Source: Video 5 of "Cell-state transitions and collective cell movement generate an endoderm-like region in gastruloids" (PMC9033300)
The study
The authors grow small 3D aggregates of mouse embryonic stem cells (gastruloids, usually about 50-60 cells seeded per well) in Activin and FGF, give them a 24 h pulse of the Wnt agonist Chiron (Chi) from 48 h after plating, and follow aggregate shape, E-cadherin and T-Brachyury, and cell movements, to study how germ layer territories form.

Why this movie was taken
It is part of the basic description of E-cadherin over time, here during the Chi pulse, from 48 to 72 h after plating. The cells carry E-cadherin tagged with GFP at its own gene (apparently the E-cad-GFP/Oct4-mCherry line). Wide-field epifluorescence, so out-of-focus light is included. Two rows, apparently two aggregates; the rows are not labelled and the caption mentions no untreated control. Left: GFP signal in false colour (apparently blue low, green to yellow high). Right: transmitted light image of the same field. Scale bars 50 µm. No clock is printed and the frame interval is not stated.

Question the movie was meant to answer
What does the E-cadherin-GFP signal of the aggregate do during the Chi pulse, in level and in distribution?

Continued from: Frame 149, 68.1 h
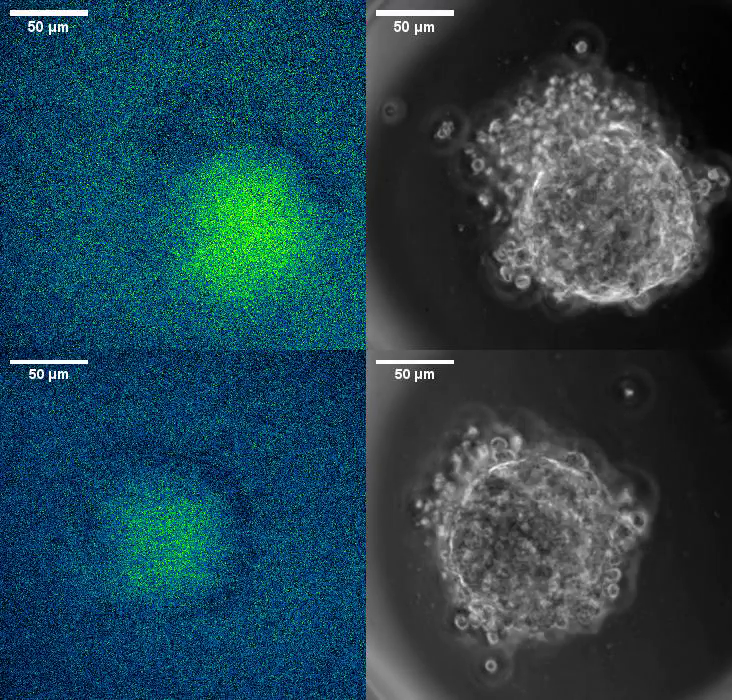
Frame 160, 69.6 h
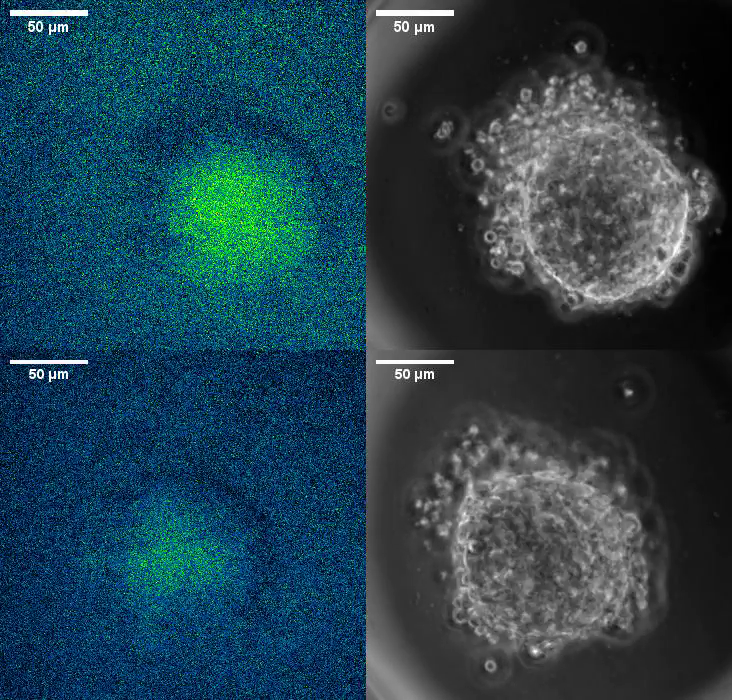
Some 21-22 h into Chi, the cores round up and shift as whole tissues while the upper one loses more E-cadherin-GFP. The upper core first moves about 5-10 µm further out, becoming a compact sphere with a nearly continuous smooth edge by 68.9 h, then moves about 10 µm back towards its main loose-cell cluster by 69.6 h, so its outward move was partly reversed. Rounded cells emerge along its opposite margin at 69.3 h and partly flatten against it by 69.6 h. Cortical tension and cohesion would round the core, while rotation or simple uncovering could bring these cells into view.

The lower core drifts slowly, about 10-15 µm away from its loose cluster, whose cells mostly stay put. One side straightens, ending in a corner by 69.6 h, perhaps where cells remain anchored.

E-cadherin-GFP moves with both cores. The upper signal falls by about a tenth against a level background, continuing the earlier decline. The lower, already weak, holds its peak but looks more lobed at 69.6 h. A smoother, rounder core with less signal shows that total E-cadherin does not by itself set how compact the tissue is.

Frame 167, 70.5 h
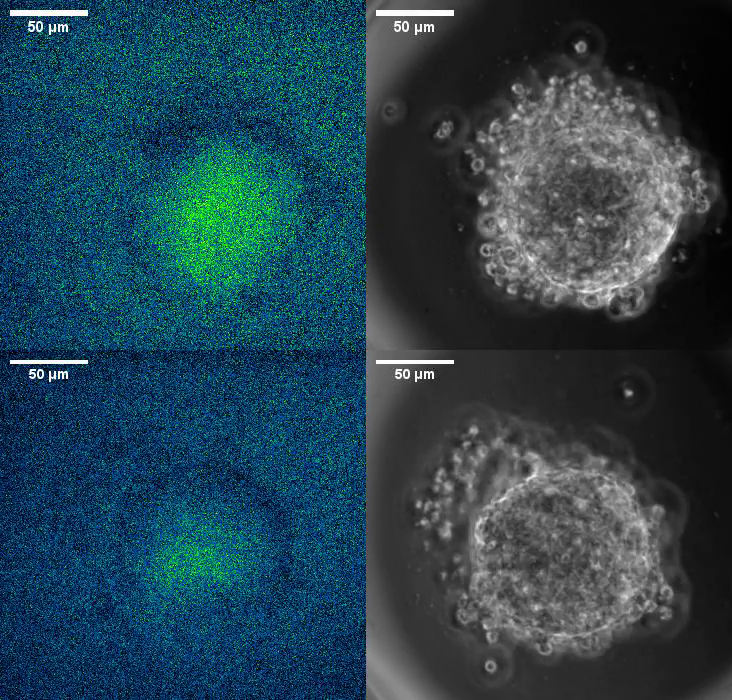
Some 22 h into Chi, the lower core resolves its angular shape into a nearly smooth sphere although E-cadherin-GFP keeps falling in both aggregates. Its corner beside the loose cluster is lost between 69.7 and 70.2 h, and the core shifts about 10-15 µm further from those cells, which stay put. Faint, stretched material now spans the gap, so the corner was probably a tethered spot where some cells stayed attached to the core. Cortical tension and cohesion could round the core once that hold gave way, though rotation could hide it.

The upper core moves about 10 µm over its main loose cluster, blurring that edge. Rounded cells disappear from its opposite flank and a group projects from an adjacent margin by 70.2 h; rotation could carry them, but I cannot trace each cell.

E-cadherin-GFP follows both cores, each dimming by roughly a tenth within the hour. The lower signal becomes more oval and central, so the lobed outline at 69.6 h was transient, but it does not regain its level, and it now covers only the middle of its core. Loss from the outer cells would give this, as would a general fall that drops the thin rim below detection.

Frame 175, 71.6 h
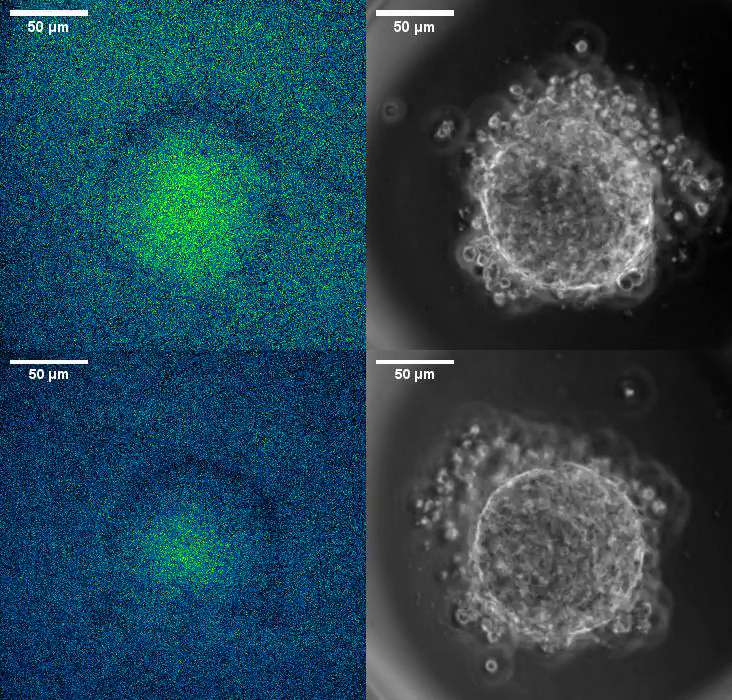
Nearly 24 h into Chi, both cores still behave as compact, cohesive tissues although their E-cadherin-GFP has fallen well below midpulse, with no stable pole. The upper core travels about 15-20 µm in small steps, leaving behind the group of rounded cells that projected from its margin at 70.2 h. Those cells hardly move and a gap opens beside them, so they are weakly coupled to the core, and uncovering now explains their appearance better than rotation. Meanwhile the core's edge sharpens, most completely by 71.5 h, probably as cohesion and cortical tension smooth its surface, although a turn could bring a smoother face into view. It covers or displaces several loose cells ahead of it.

The lower core barely travels but rounds further, and its corner does not return, consistent with released attachment.

E-cadherin-GFP follows the upper core and dims by about another tenth; the lower signal stays weak and compact. Backgrounds stay level. Adhesion evidently remains sufficient, perhaps because enough E-cadherin stays at junctions or another cadherin contributes, but total GFP cannot show where the protein lies.

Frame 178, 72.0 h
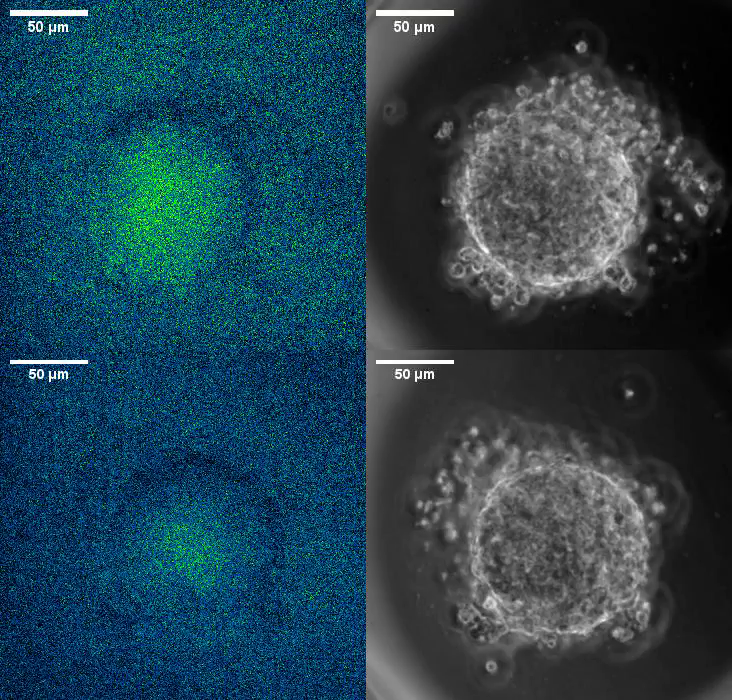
At the end of the Chi pulse, both cores remain cohesive but carry much less E-cadherin-GFP than at midpulse. The upper core shifts about another 10-15 µm, mostly after 71.7 h, widening the gap to the detached cells, which barely move. Rounded cells flanking its lower margin shift by only about 5 µm and stay in contact, so they are partly coupled to it or pushed along. Uneven cortical tension or passive rolling could move the core. The lower core hardly travels and its corner stays lost, consistent with released attachment.

In both aggregates the signal above background is now about half what it was at 48 h. The lower signal is confined to the middle of its core. The upper sits about 10-15 µm off its core's centre, away from the detached cells, too briefly to call a pole.

The cores are now about 105 µm across, up from roughly 85-90 and 75-80 µm, probably through proliferation and added cells. Growth alone would thin a fixed amount of protein, but the summed signal has also fallen, so E-cadherin is probably being lost; bleaching or deeper, more opaque tissue could add to this. Without an untreated control, it cannot be assigned to Chi.

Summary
E-cadherin joins the stem cells of each aggregate through catenins to actin, while cortical tension rounds the tissue. By inhibiting GSK3, Chi stabilises β-catenin, which serves both Wnt transcription and cadherin junctions. At 48 h, incompletely packed cores sat among loosely attached cells. The lower core drew in a lobe by 51 h, and the upper formed and reabsorbed a bulge (56.8-57.9 h) and a bud (60.6-61.4 h). Both cores repeatedly shifted and partly returned, often leaving loose cells behind; the lower moved about 25 µm by 66 h. By 72 h both were smooth spheres about 105 µm across, so cohesion survived the pulse. E-cadherin-GFP had two phases in both aggregates. Until about 62-63 h the summed signal held or rose by 20-30% as the cores grew; it then fell steadily, to about half by 72 h, while cores kept growing and rounding. T-Brachyury and β-catenin were not imaged here.

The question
Largely answered for level, partly for distribution. E-cadherin-GFP is kept through the first 14-15 h of Chi, then declines in both aggregates together: signal over the core's centre at 72 h is about half that at 48 h, and the sum is about 55% (upper) and 45% (lower) of its 62-63 h peak. Background stays level, so a lamp change does not explain it; bleaching, focus and deeper, more opaque tissue could contribute. The one-frame dropout in the upper field at 67.5 h is an imaging fault. Distribution is broad and roughly central, with passing asymmetry (60.6, 66 h). Late on, the lower signal covers only the middle of its core and the upper sits slightly off centre, but no lasting pole is established. Junctional localisation is unresolved, and no untreated control isolates Chi's effect.

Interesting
1. The decline starts about 15 h into Chi, not at once. In the study's companion T-Brachyury movie over the same pulse, that signal rises from about 57 h and levels off near 68 h, so E-cadherin may fall after mesendodermal commitment begins. ES cells in Activin and Chi lose membrane E-cadherin (PMC4171571), and gastruloids lower its transcript as the T pole forms (PMC11607688). Confident of the timing, low to moderate in the link, because the aggregates differ. Image both reporters together, with and without Chi, and with fewer exposures.

2. Both cores become smoother and rounder while E-cadherin-GFP halves (63-72 h). Surface tension, junctional recruitment or another cadherin may matter more than total E-cadherin. Moderate confidence in the pattern, low in the cause. Measure junctional E- and N-cadherin by confocal imaging, and surface tension by micropipette aspiration.

3. Loose cells show little E-cadherin-GFP, clearest beside the upper core at 68.1 and 72 h, and stay put as cores shift (51-54, 62-72 h). They may be dying or E-cadherin-poor cells sorted outward, though a thin layer also looks dim; tension-driven rolling or passive settling could move the cores. Use membrane and death markers, and track sparse nuclei in 3D with and without myosin inhibition.

